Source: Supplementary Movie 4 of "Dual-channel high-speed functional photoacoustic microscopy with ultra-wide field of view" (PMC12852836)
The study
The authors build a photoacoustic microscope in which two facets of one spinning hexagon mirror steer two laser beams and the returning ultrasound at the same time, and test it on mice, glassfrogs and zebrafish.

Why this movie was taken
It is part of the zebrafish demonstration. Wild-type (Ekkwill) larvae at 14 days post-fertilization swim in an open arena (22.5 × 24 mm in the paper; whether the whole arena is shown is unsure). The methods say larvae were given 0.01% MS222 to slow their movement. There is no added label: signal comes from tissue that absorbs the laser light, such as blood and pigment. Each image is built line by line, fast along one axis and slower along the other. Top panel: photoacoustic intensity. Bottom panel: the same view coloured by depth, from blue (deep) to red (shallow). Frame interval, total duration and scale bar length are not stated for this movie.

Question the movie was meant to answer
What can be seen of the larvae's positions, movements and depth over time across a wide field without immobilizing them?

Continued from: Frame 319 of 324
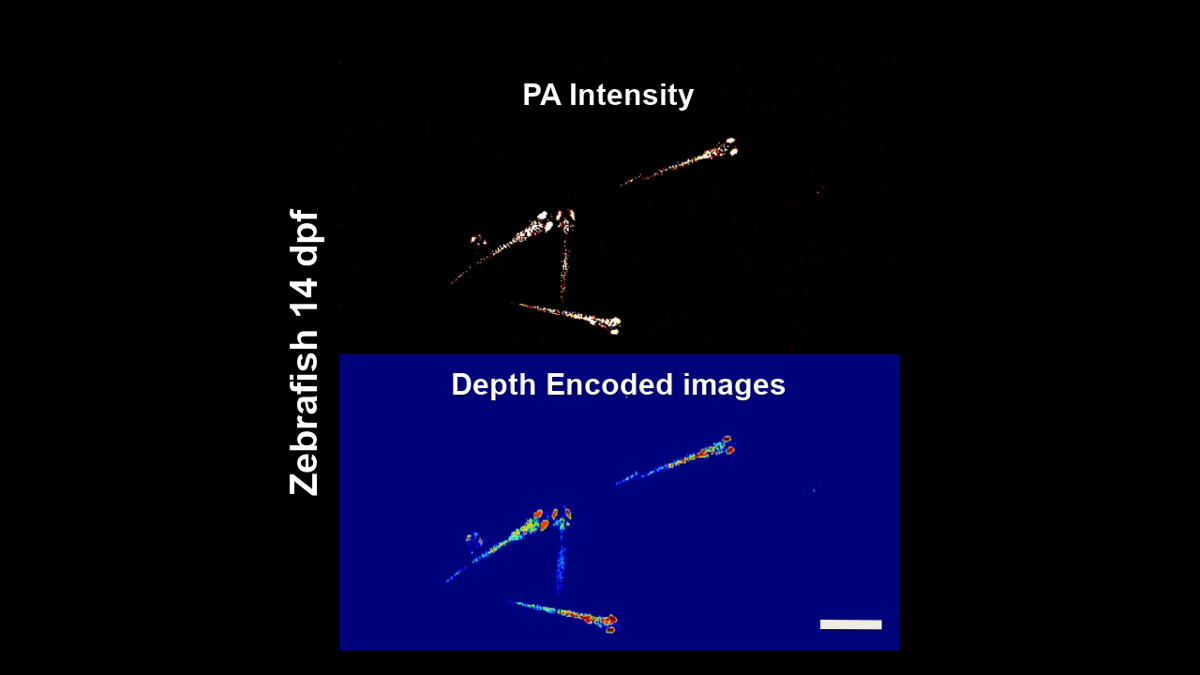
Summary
Melanin, with some haemoglobin, probably makes these larvae visible: the eyes and pigmented trunks give the strongest signal. Trunk muscle normally powers swim bouts and fins trim posture; MS222 acts mainly on the neural sodium channels that drive them (PMC4121177). No interval is given, but each view is held for about six frames, and the companion 8-dpf movie, held the same way, steps 15 seconds per view, so views here may also be about 15 seconds apart. At frame 1, two larvae are visible. The fainter one drops out of detection by frame 13, perhaps without leaving. A probable single swimmer crosses around frames 49-55, recorded in separate pieces as if it darted between pauses, and is gone by frame 61. The central larva stays straight and parked, apart from a brief possible roll at frame 13. The edge larva yaws about 35° by frame 103, then roughly 12° more by the end. A larva creeps to the central fish's tail by frame 145 and stays. Another moves in largely sideways or tail-first from about frame 157, yaws about 60° by frame 181, and five are visible by frame 205. The far-corner larva rocks in heading and makes one large turn by frame 229; by frame 319 it has moved well into the arena. No strong C-bend was caught, so muscle or drift remains inferred.

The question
The movie answers this partly. Position is clear for unrestrained larvae: parked (central, frames 1-319), yawing (edge, frames 61-103), drifting (newcomer, frames 157-229) and progressing head first (far corner, frames 253-271 and 307-319). Up to five are followed together from frame 205. Fast movement is poorly resolved: the swimmer at frame 55 appears as cut pieces. Alternate views differ in detection and slightly in position, and the far-corner larva's rocking keeps the same rhythm, so only its advance and its turn near frame 229 are secure. A fixed seam repeats body parts over about a fifth of a body length. Depth is the weakest answer. Eyes map shallow and tails deeper, but depth changes often accompany signal changes, so no climb or dive is secure. Firm speeds need the true interval and scale.

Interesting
First, the central larva shows no visible startle when a neighbour crosses its tail (frames 145 and 229) or another settles beside its head (frame 295). MS222 at 84 mg/L abolished touch responses in other larvae (PMC8996001), so 100 mg/L could explain this, yet other fish here still move, and the fish may never touch. Confidence is high for no visible response, low for cause. Test with taps across MS222 doses, filmed by a fast camera.

Second, all five larvae share shallow eyes and deeper tails. This could be a head-up posture from altered buoyancy or balance under MS222, or a bias from strong eye absorption. Confidence is moderate for the pattern, low for posture. Test with side-view video and fixed larvae at known tilts.

Third, the far-corner larva rocks in step with alternate views while the central larva does not. The scan may stir the water and push loosely floating fish, or the fish may rock by itself. Confidence is high for the rhythm, low for cause. Test with floating beads, dead larvae and a still camera recording beside the scanner.

